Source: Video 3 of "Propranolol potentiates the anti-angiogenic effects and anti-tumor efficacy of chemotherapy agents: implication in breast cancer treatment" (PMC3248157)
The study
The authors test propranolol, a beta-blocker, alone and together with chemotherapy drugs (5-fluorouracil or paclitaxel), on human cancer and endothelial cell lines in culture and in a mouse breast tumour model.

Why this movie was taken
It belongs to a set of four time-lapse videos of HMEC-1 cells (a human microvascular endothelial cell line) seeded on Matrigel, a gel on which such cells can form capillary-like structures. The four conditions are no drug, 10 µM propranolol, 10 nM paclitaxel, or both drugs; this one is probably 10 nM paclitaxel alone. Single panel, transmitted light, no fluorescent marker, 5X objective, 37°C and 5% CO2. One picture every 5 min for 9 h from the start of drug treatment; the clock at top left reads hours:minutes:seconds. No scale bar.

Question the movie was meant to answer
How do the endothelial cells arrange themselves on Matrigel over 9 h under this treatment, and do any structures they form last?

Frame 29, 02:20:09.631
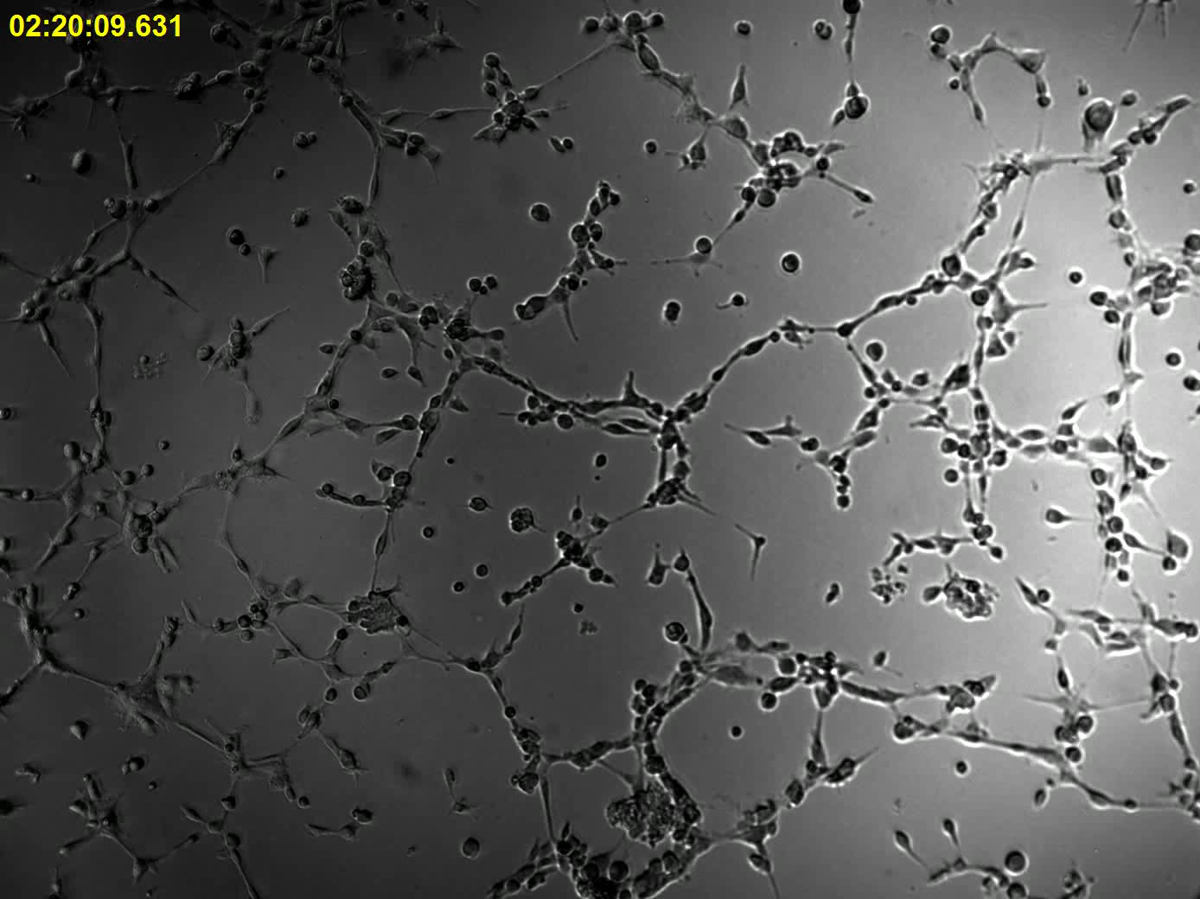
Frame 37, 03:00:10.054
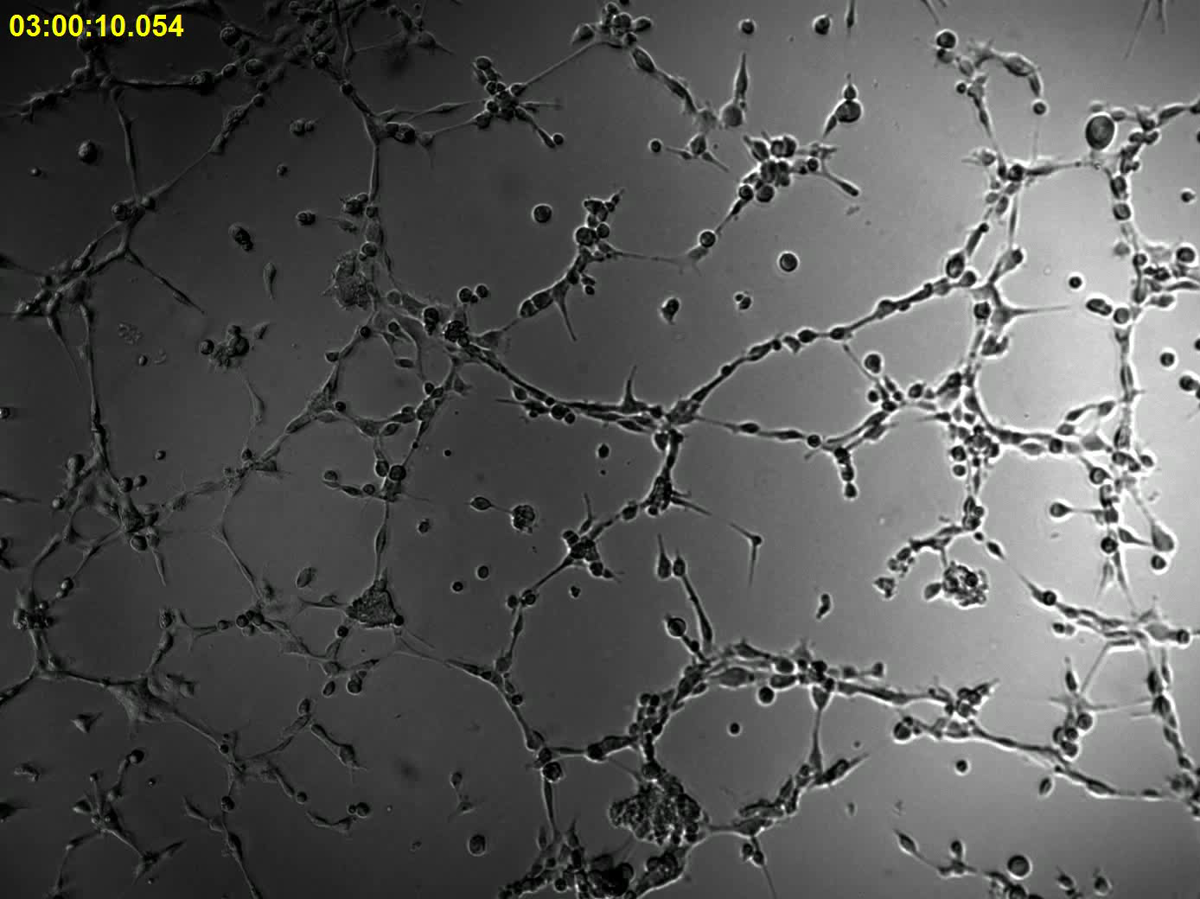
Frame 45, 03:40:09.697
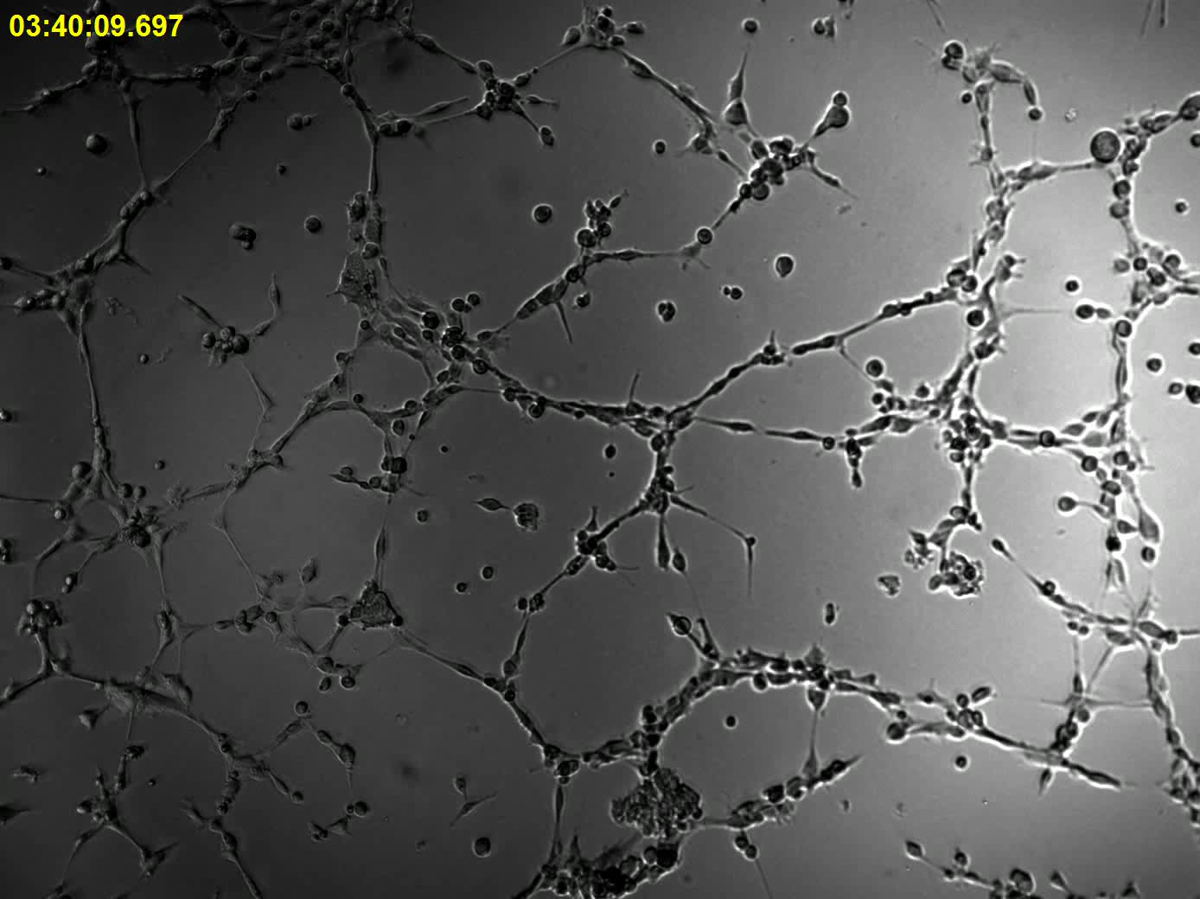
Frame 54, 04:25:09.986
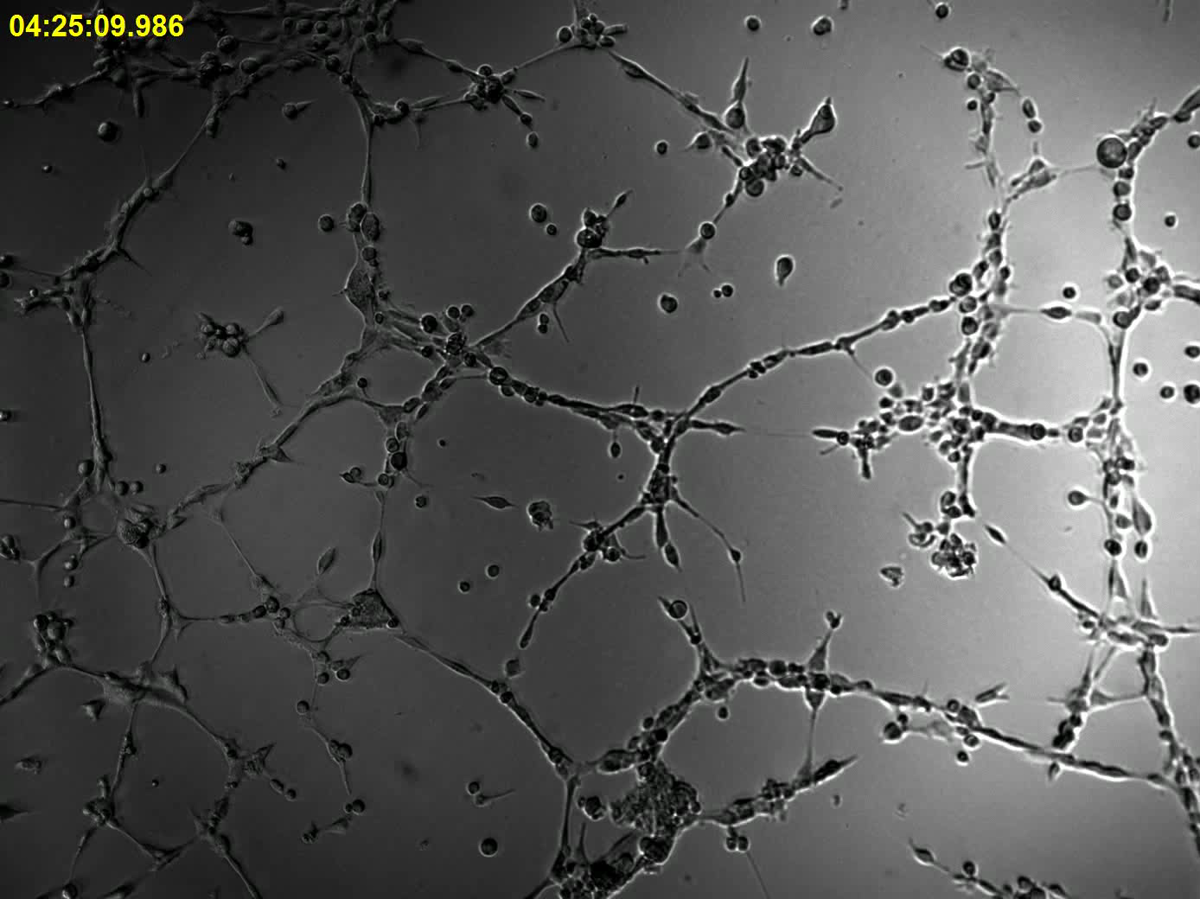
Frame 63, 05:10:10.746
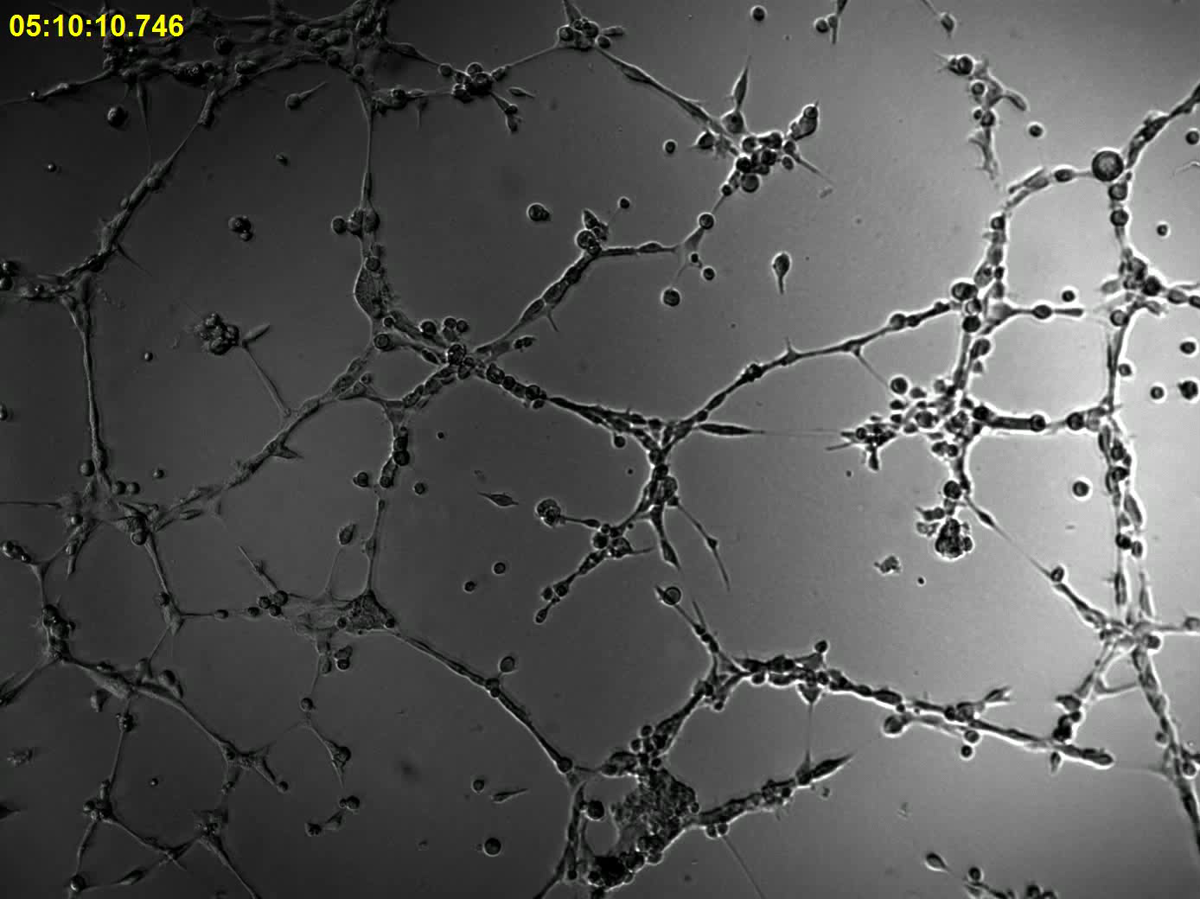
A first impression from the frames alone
An early thinned strut lasts over 6 h and marks where the upper cord later loses its cells. Seen: the left flank of the former right-hand ring is cell-lined at about 1:45. By about 2:20-2:30 much of it is a thin strand without an obvious cell body, and it is still there at 9:00. When the upper cord loses its cells from about 6:30, the bare stretch lies on the central side of the strut's attachment, while the node side stays cell-lined and kinks there. Inference: the strut may act as a guy-line that halts cell retreat and sets where the cord fails. A very thin element would then control the network's failure pattern, and being bare would not mean being weak. Alternatively, cells simply gather at any branch point.

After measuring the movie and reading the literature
A thin strand persists beside a thinning cord
In one network of blood-vessel-lining cells on gel, one strand abandoned by its cell nearly faded, thickened again and lasted over six hours, but it slid along as its neighbours moved, and whether it affects where the neighbouring cord comes apart was not tested.

Two things could not be tested: no strut was cut, and no force was measured. What follows separates what is seen from what is inferred, and it concerns one strut and one cord.

Endothelial cells on Matrigel gather into chains and rings, and some meshes later open and merge. The reader asked whether one thin diagonal strand controls where a neighbouring cord loses its cells.

The strand is real. The ring's left side carries cells until about 2:05; its cell body then slides toward the node and leaves a thin line. It stands above an empty-gel control in 80 of 81 frames from 29 to 109. It is not unchanged: contrast falls from 83 to 3 at frame 53, equal to the control, although a faint line is visible by eye, then climbs to about 76 by frame 101. A dark foot grows at its attachment. This suggests a cell process re-investing the strand, but transmitted light cannot tell process from matrix.

The late gap in the upper cord is real. It opens at frame 77, about 45-50 px central of the attachment, and its node-side edge then keeps 24-37 px from the attachment. That fits a guy-line. However, the attachment, read by eye, moves about 77 px toward the node after frame 38, fastest after the gap opens, and the strut shortens. Retreat is not halted, though partial restraint is not excluded.

The cord had already parted in this region at frames 43-45, about 55 px from the attachment, and rejoined. The region lies near the old join between the ring corner and a chain from the central junction. An old weak join is possible, but the lower cord opened away from its latest join, so this fits 1 of 2 cords. That lower cord opened mid-cord with no strut beside it. Of six gaps scored by eye in two movies, three lay beside a branch; this unblinded count settles nothing. With about eight joints in a cord, one in four would flank an attachment by chance. Bare strands also occur in the probable untreated movie, so the drug is not required for them.

The paper reports structure area and stills, including Figure 5 for this experiment, and no break sites. PMC6834294, opened, already states that narrow clusters break and retract so that holes merge. Left over is one strand that fades and recovers.

My judgement: observation partly confirmed; guy-line not supported. Coarsening without special strut control is about 70% likely. Cutting struts and scoring many cords would decide it.

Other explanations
1. Guy-line: the strut halts retreat and sets the break. Test needed: cutting the strut, or many cords with and without struts; neither can be run here. For: near-constant distance of the gap edge from the attachment after frame 80, and the kink. Against: attachment and gap edge keep moving nodeward; the strut thickens as it shortens; the parallel cord parts with no strut. A moving attachment could still be a partial restraint, so it is not excluded. About 10%.
2. Branch points hold cells, so gaps fall one joint away at any branch. For: video 4, frames 88-96; right-hand horizontal strand here. Against: lower cord here and early upper gap, radial strand in video 4. 3 of 6, unblinded and incomplete. About 30% as a contributor; compatible with the best reading.
3. Chance. With roughly 8 joints in the cord (estimate by eye), 2 flank the attachment, about 1 in 4. Not excluded.
4. Strand is a cell process rather than bare matrix: the broad foot and re-thickening favour a process or re-invested strand later on (about 65%); needs labels.
5. Paclitaxel effect: not tested. Bare strands also occur in the probable no-drug movie, so the drug is not required for a strand, but rates were not compared.

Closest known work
Nearest, PMC6834294 (opened, passages): Matrigel patterning reflects contractility. Same: 'long and narrow clusters eventually break and retract, letting the adjacent holes merge', with cells and matrix moving together and a model of failure under stress. Differs: in the passages read, side struts are not related to break position. Left as new: only the fading and re-thickening of one strand, and an untested link to a break site. PMC6327038 (opened, passages): endothelial cells on Matrigel recruit matrix, reorganisation is permanent, and force along aligned fibres between cells is proposed. Differs: no break-site analysis in the passages read. PMC6863948 and PMC8553622 (not opened, search abstracts only): abandoned vessels and empty basement-membrane tubes in tissue; a loose likeness.

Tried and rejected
A first strut-darkness measure without a control stayed at 16 at frame 53; replaced by a flank-subtracted line search with an empty-gel control, which gives 3.0 there. Kymograph rows with a wrong path were not used for gap width. A rule that gaps open at old joins was not adopted, because the lower cord opened away from its latest join. Not done: automatic tracking of the attachment, blinded or complete counting of gaps, following single cells. PubMed Central searches returned no paper on side struts and break position; they match titles and abstracts only.

